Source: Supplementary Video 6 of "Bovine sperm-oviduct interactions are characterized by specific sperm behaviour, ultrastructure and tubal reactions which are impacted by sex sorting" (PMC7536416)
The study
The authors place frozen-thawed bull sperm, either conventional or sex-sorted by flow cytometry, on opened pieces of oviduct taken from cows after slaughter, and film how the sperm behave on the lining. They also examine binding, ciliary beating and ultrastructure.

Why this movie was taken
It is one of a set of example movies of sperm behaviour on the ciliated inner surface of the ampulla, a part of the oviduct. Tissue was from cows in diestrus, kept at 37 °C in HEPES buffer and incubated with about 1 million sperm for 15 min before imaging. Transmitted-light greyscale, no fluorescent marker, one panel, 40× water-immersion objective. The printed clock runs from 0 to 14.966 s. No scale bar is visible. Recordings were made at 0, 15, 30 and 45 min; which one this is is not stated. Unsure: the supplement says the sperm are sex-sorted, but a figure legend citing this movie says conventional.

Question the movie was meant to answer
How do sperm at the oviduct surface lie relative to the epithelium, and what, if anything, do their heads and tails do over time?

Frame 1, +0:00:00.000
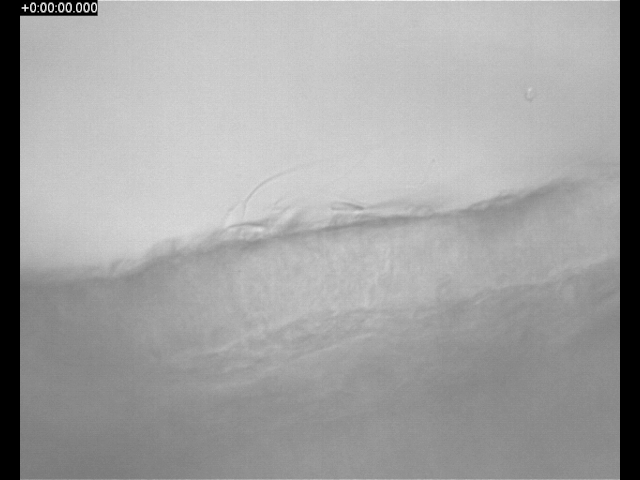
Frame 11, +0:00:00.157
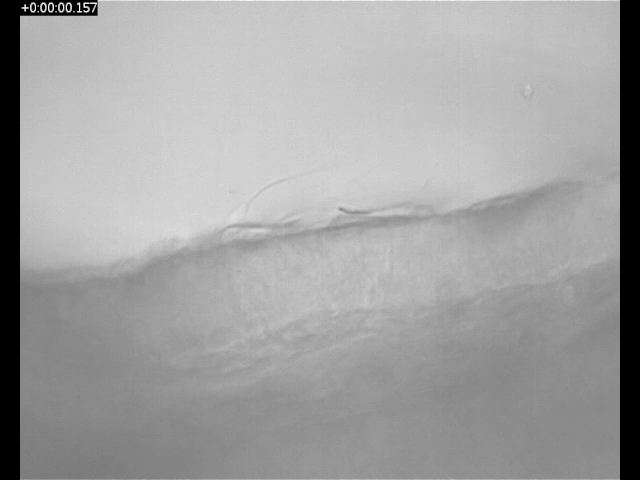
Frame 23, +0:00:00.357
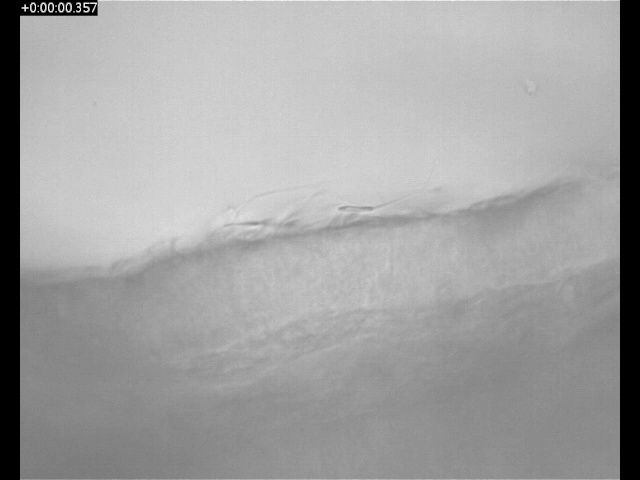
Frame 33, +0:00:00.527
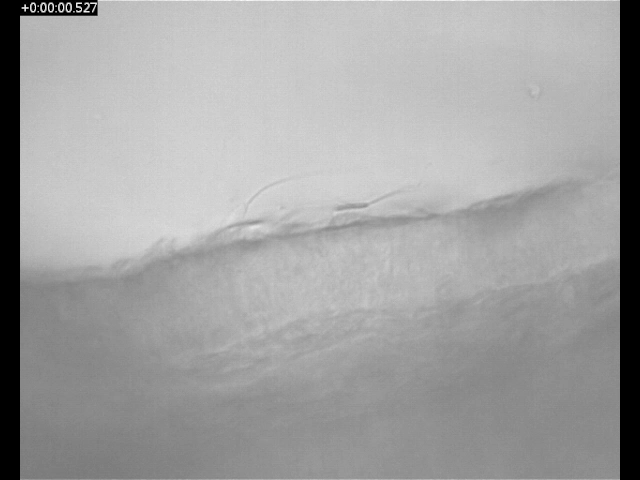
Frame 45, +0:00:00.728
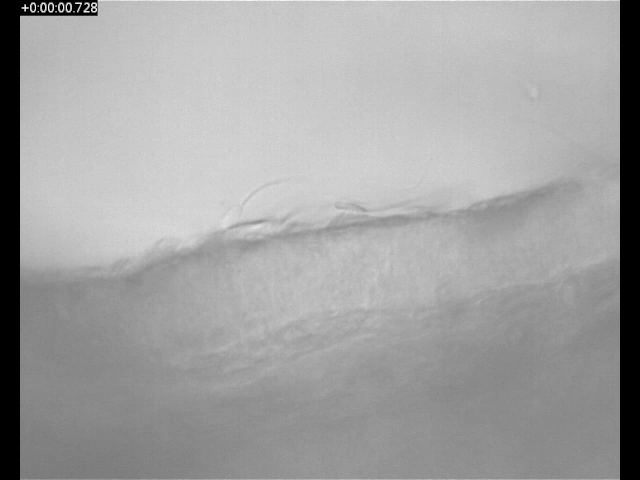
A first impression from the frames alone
A slow, regular 1.4 Hz oscillator that keeps its period while its swing shrinks. Seen: the kymograph shows about 20 waves in 15 s, spaced about 0.74 s apart with only small variation by eye. Later waves look shallower than many early ones, with spacing little changed. My notes also recorded a temporary weakening near 11.6-13 s and partial recovery. Known: free bovine sperm beat and roll several-fold faster, and neighbouring cilia here flicker at about 5-10 Hz. Inference: the period is set by something slower than either motor. Candidates are slow precession of a loaded flagellum, or a flutter-like instability in which steady thrust works against an elastic tether; both are guesses. An amplitude change without a rhythm change argues against random ciliary buffeting as sole driver.

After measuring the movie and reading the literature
One "immotile" bound sperm swings every 0.74 seconds
One bull sperm stuck to the oviduct lining, which the paper appears to show as its example of an immotile sperm, swings up and down 20 times in 15 seconds with a very steady rhythm, while part of its apparent weakening comes from the sperm sliding past the line where it was measured.

What drives this motion was not tested: there is no tail-inactivated sperm, load change or second focal plane, and the search for a separate faster tail beat was negative. What is seen concerns one sperm of the two bound here.

That sperm, held near the front of its head on the ciliated surface, swings its rear head and tail 20 times in 15 s. The period is 0.736 s with about 3.4% scatter, near the sampling limit. Frequency is 1.33-1.36 Hz in every third of the movie, and unfiltered autocorrelation stays high for six cycles. The tissue is still and no frames repeat. The rhythm is real.

The shrinking swing is weaker. At one column it falls from 15 to 12 px, but not near the tip and not significantly further back. The head slides about 4 px along its axis and partly returns, so a fixed line samples a less mobile part. At a co-moving point the trend is not significant, though some weak cycles remain and at one column time predicts swing slightly better than the slide. Part, not all, of the decline is probably an artefact.

The path is not simple rocking: the head looks dark and compact going up, pale and open going down, in 18 of 19 cycles. I infer a cone-like path, probably driven by the flagellum; a full turn is unproven. Two ciliary patches elsewhere beat at 4.9 and 8.3 Hz without a 1.36 Hz excess, but cilia directly under the head cannot be separated from it. 'Slower than either motor' is unproven, since 1.36 Hz may be the tail's own slowed beat. Elastic flutter is untested.

In four other movies, 1 of 6 bound sperm has a comparable rhythm: the paper's 360-degree rotator, at 1.14 Hz with harmonics but much less regular. An agile sperm gives about 3.3 Hz and a lagging one 2.4-3.0 Hz, depending on the clock. Movie 3's 'immotile' sperm has only weak lines, the top at 1.38 Hz.

The paper describes rotating sex-sorted sperm that stop within minutes, with no sperm rates in the passages read. Fig 1e appears to circle this very sperm as immotile, and sources disagree on whether it is sex-sorted. The Figure 2 image was not opened. Trapped human sperm roll at 4-9 Hz and head-tethered ones turn at 0-0.5 Hz, so slow turning of held sperm is known. What is left is one rate from one cell and a questionable label.

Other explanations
(1) Slow, nearly planar beat of a failing ('lagging') sperm, 0.25. For: the paper defines lagging as low-frequency reduced tail movement, and no faster beat was found. Against: up/down asymmetry of the head image in 18 of 19 cycles; the one lagging sperm measured is faster, 2.4-3.0 Hz.
(2) Passive rocking by cilia, 0.15. For: the head sits on moving cilia; the strip beneath it carries a strong 1.36 Hz signal (34x) and residual lines at 4.2 and 1.6 Hz, but overlaps the head, so cause and leakage cannot be told apart; the tuft under the tail also carries some (5.5x), possibly the tail crossing it. Against: two ciliary patches away from it run at 4.9 and 8.3 Hz with no excess at 1.36 Hz (1.0x, 1.6x; head 56x), and the tuft's own rhythm, 6.2-6.6 Hz, is not a multiple.
(3) Beat between two ciliary rhythms, 0.05: not tested.
(4) Flutter-like instability of thrust against an elastic tether, 0.1 (as mechanism, overlaps the best reading): not tested; this movie cannot distinguish it.
(5) Artefact: rhythm <0.02. Amplitude decline mainly from a fixed line over an axially sliding head, 0.55; a small true decline, about 0.3.

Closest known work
NEAREST: PMC7536416 (source, opened): bound bull sperm with 360-degree rotation; same setting and kind of motion, but no rate given and this cell called immotile. What is left as new: one measured rate and regularity (1 cell) and the mismatch with its label.
PMC9790903 (opened, passages): optically trapped human sperm roll at about 4-9 Hz; held sperm, but faster, another species, no epithelium.
PMC5680276 (opened, passages): human sperm tethered by the head turn at 0-0.5 Hz on a beat near 20 Hz; slow turning of held sperm, but planar and of varying speed.
PMC4354980 (opened, passages): mouse sperm tethered at the head base spin or beat (one at 3.9 Hz) and tethering prevents rolling, which counts against free roll here.
PMC4667638 (opened, passages): free bull sperm rotate in bulk, beat-cross frequency 18.8 Hz.
PMC6659645, PMC10293210 (opened, passages): bovine sperm-oviduct studies, no sperm rhythm in the passages returned; PMC4832340 keyword check, no match.
PMC11285820 (abstract only): follower-force filament oscillation, a model and not sperm data.

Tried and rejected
Drift, repeated frames and aliasing do not explain the rhythm. Trend in period: none (rho 0.14, p=0.54 at 368; 0.36, p=0.13 at 376). Separate fast tail beat: negative; a weak 6.08 Hz line in the tail-only window (2.4x) and the 6.55 Hz line first seen there are attributed to the ciliary tuft beneath (16x); the same spectrum finds the neighbour's 11.5 Hz line (35x). Correction on re-check: my earlier 2.4 Hz for Movie 4 ignored its faster printed clock, and I had left out the weak 1.38 Hz line of Movie 3's 'immotile' sperm and the 0.55-0.62 Hz power of its hyperactivated one. The claim that most of the weakening is artefact was narrowed to part of it.

